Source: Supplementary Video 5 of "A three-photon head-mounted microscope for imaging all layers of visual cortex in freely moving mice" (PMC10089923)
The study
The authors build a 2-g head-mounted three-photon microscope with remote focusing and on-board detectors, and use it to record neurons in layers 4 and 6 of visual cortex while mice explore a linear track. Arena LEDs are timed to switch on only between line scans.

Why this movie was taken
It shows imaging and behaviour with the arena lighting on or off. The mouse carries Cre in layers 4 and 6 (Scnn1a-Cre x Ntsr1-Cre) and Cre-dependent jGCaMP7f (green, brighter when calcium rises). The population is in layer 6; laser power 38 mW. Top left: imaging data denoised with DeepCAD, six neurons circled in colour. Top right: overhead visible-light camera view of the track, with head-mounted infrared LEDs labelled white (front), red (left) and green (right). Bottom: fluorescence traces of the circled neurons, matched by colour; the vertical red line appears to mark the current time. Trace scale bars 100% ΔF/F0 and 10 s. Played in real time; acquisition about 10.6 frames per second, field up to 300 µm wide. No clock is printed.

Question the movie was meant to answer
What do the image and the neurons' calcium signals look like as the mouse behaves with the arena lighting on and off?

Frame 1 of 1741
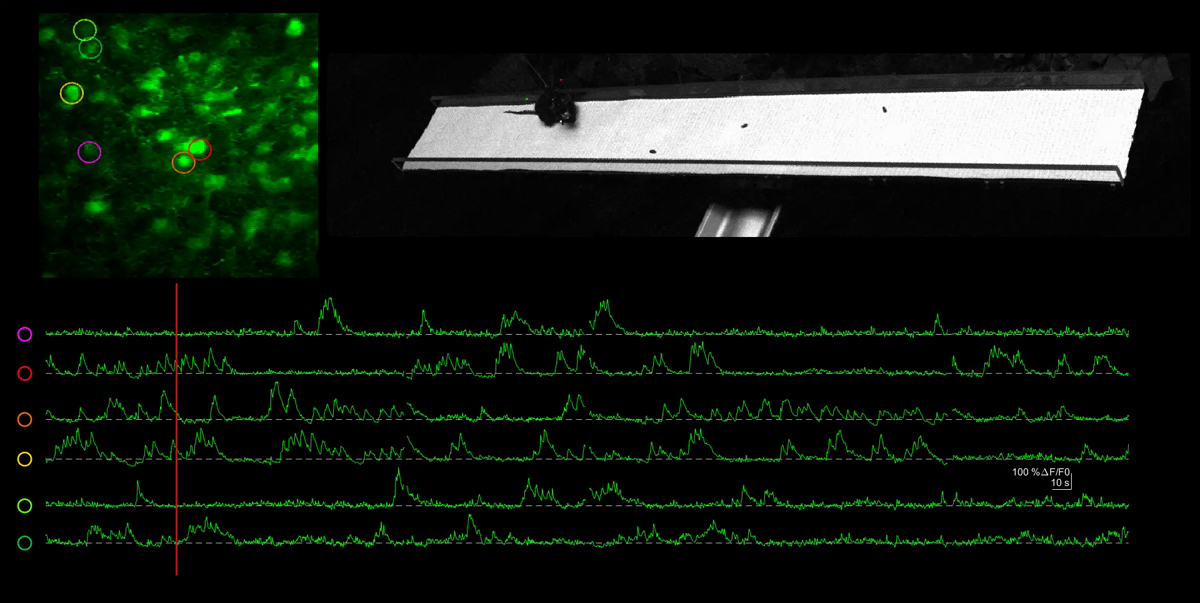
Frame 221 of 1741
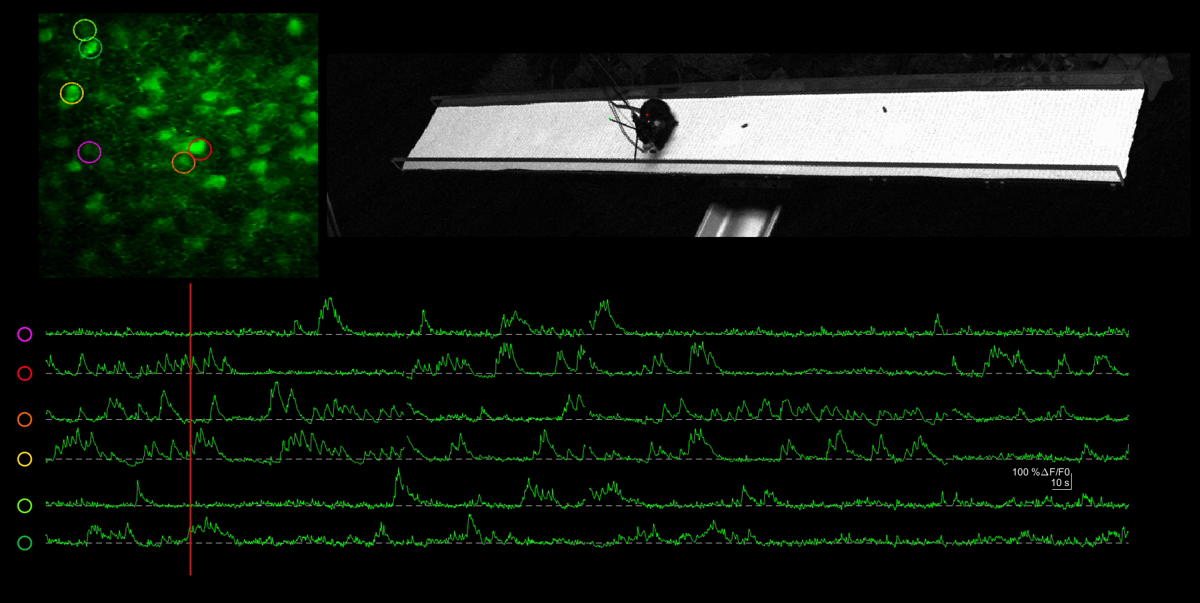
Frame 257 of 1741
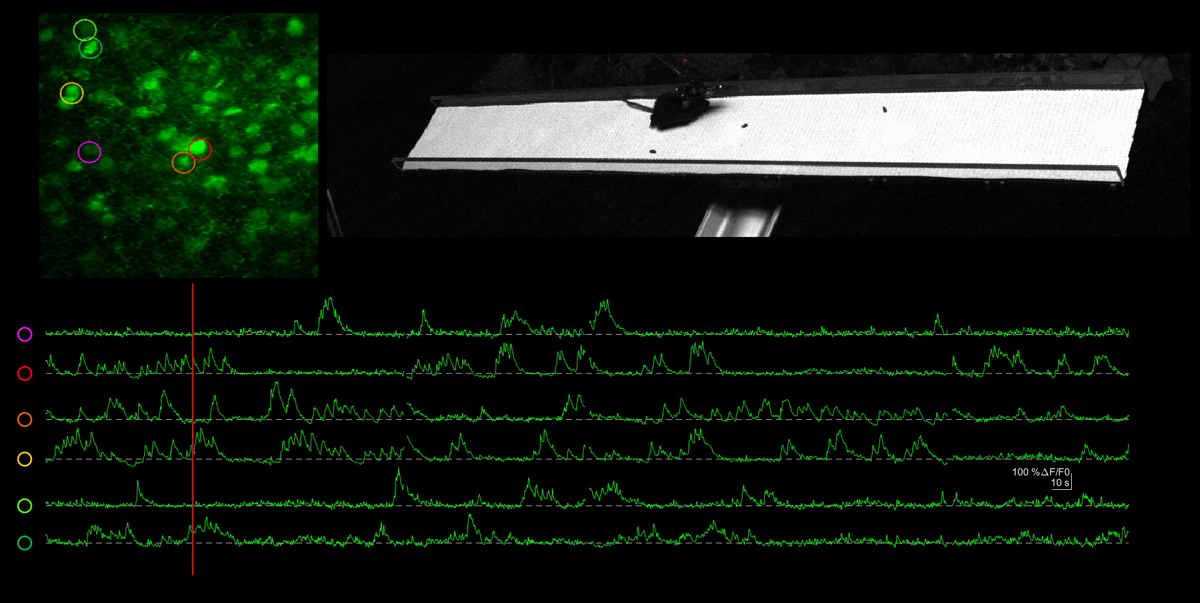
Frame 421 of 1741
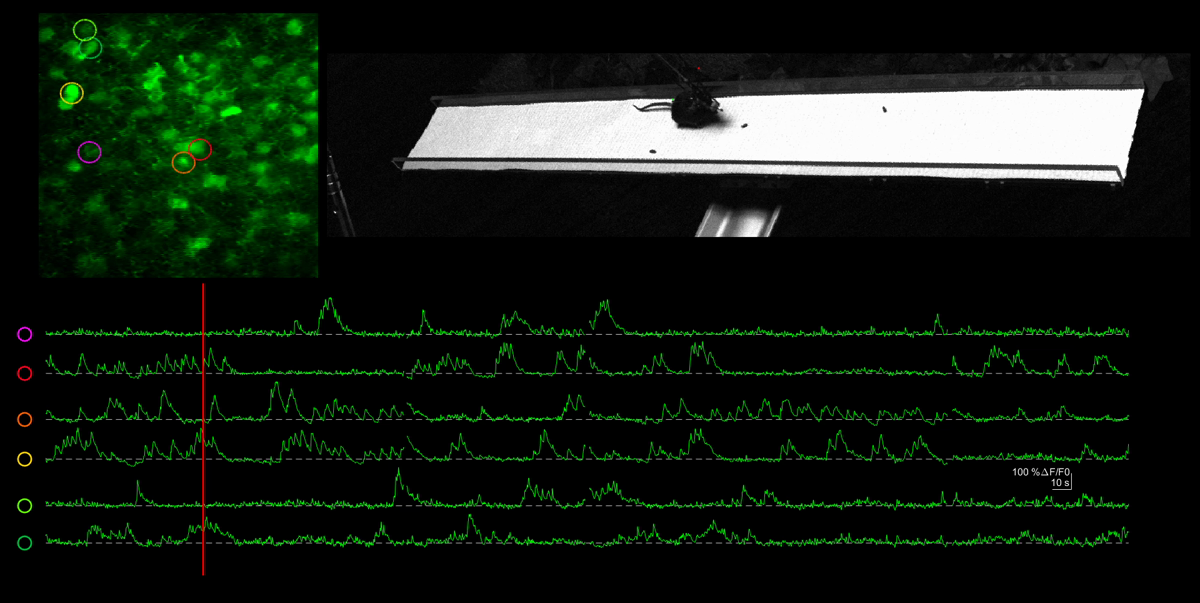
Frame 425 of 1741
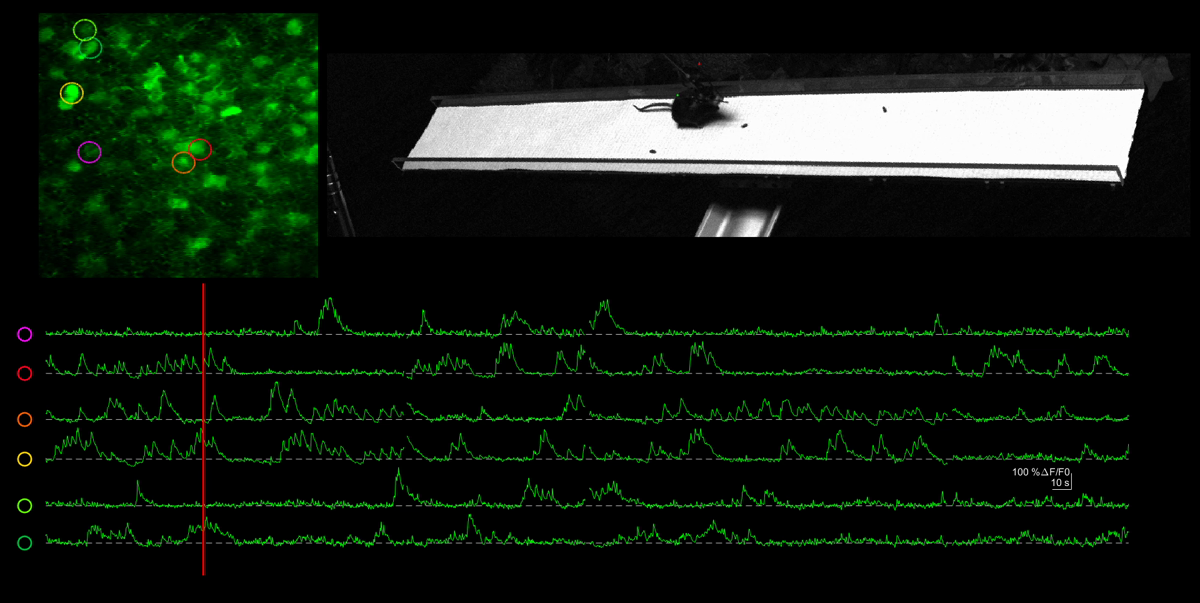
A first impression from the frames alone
The second neuron may follow the arena lighting in minute-long blocks of activity and silence. Seen: the second cell fires repeatedly before and during the lit part of the movie, has its last transient just before lights-off (about frame 765), and stays flat to the end. The printed trace runs far past the movie. It stays flat until roughly a minute and a half after lights-off, resumes, falls silent again for a similar or longer time, then restarts abruptly near the right end. The last silence and sharp restart are clear in the close-ups. Cursor travel (about a tenth of the trace in 58 s) gives these rough durations. Inference: if the arena lights were switched in blocks of this length, the cell could be gated by ambient light, while the touching third cell fires in the dark. The movie shows only one switch, so behavioural state or location could equally set the blocks. The notes stopped at the cursor and did not use this evidence.

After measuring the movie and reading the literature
One layer-6 cell falls silent in darkness
One visual-cortex cell was nearly silent in both dark periods and active in every lit one, and the paper already prints this same trace, with the dark periods shaded, as an example.

The first reader noticed that one of two touching layer-6 cells worked in minute-long blocks and guessed that they might follow the room lights, although the movie shows only one switch. The observation holds. The guess about timing holds too, because the paper prints the answer. The cause remains untested in this cell.

The lights go off between frames 763 and 766. The cursor runs at 1.91 px/s, in agreement with the scale bar, and the soma's brightness follows the second printed trace at zero lag (r = 0.93). The cell fires repeatedly in light, peaks once more at the switch, fades within seconds and is silent for 92.5 s. It resumes, falls silent for about two minutes apart from a marginal blip, and restarts.

The missing lighting record is in Fig. 5b. Trace i has this trace's shape: 13 of 13 peaks read from it fall within 3.2 px of movie peaks, rms 0.7 s, far better than random positions. Its dark boxes map to x = 225-406 and 770-949, matching the measured lights-off and the breaks in the printed traces. So the cell is nearly silent in 2 of 2 dark periods (active in 1-3% of samples) and active in 4 of 4 lit segments (32-53%). The touching cell is more active in the dark.

Imaging artefacts are unlikely. No measured cell steps unusually at the switch, the touching cells share little signal in the dark (r = 0.05), neighbours stay visible, and firing returns at full size. Supplementary Fig. 10 shows no systematic offset over light switches.

Several measurements speak against a simple light switch. The second silence begins about 27 s before lights-off. Silent runs up to 25 s occur in light. The circular-shift p of 0.018 becomes about 0.09 after correction for five traces. In this clip the tracked point moves faster in the dark and its speed correlates -0.32 with the cell, but light and dark use different trackers. The mouse does revisit lit-period positions in the dark while the cell is silent, which argues against location. Across datasets the authors find equal speed, and light preference in 880 layer-6 neurons both moving and still.

The finding is therefore correct but already published: the text describes this cell type and cites this video. New interest is low.

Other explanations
1. Locomotion or location sets the blocks (about 15%). For: the second silence begins in light; in this clip the tracked point moves faster in the dark (mean 32 against 13 px/s), though that compares head LEDs with a body outline and is not a fair speed test; in the dark, tracked speed correlates -0.32 with soma brightness, in light 0.13. The early-dark brightness decay contributes to the dark value (inference). Against: the dark positions (x about 363-570) overlap the lit ones (323-508), so the cell is silent in stretches of track where it fired in light (coarse tracking); the paper finds equal speed in light and dark across datasets.
2. Focus drift (about 2%). Against: the touching cell stays visible and fires; other cells brighten; activity returns twice.
3. Light leak (about 1%). Against: steps at the switch are ordinary for every ROI measured (percentiles of absolute step 0.26-0.82); the paper finds no offset over 22 transitions, although it reports occasional short artefacts when lights come ON, consistent with the trace breaks.
4. Spill-over from the touching cell (about 1%). Against: pixel correlation in the dark 0.05.
5. Bleaching. Excluded by full-size recovery.

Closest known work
Nearest: PMC10089923 (source, opened): same cell, same trace, same claim, with the lighting shaded. Nothing new is left except the descriptive detail of the 27-s early silence.
PMC12893793 (opened, passages): V1 populations represent mean luminance; layer 2/3, two-photon imaging.
PMC13345954 (opened, passages): later head-mounted multiplane microscope for lit and dark conditions; no matching single-cell light result in the passages read.
PMC5896233 (abstract opening only, not opened): vestibular head-rotation input to mouse V1 layer 6; ambient light blocks not mentioned there.
PMC5030095 (abstract opening only, not opened): locomotion and darkness in V1 layers 2/3 and 4.

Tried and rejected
First digitisation used the wrong rows and correlated negatively with the red soma; redone with each trace's own baseline. Light leak, focus drift, spill-over and bleaching were checked and rejected. A within-movie speed comparison was run but is not decisive, because the light and dark trackers follow different body parts. Videos 3 and 4 have no usable light switch. The literature searches found nothing closer than the source.

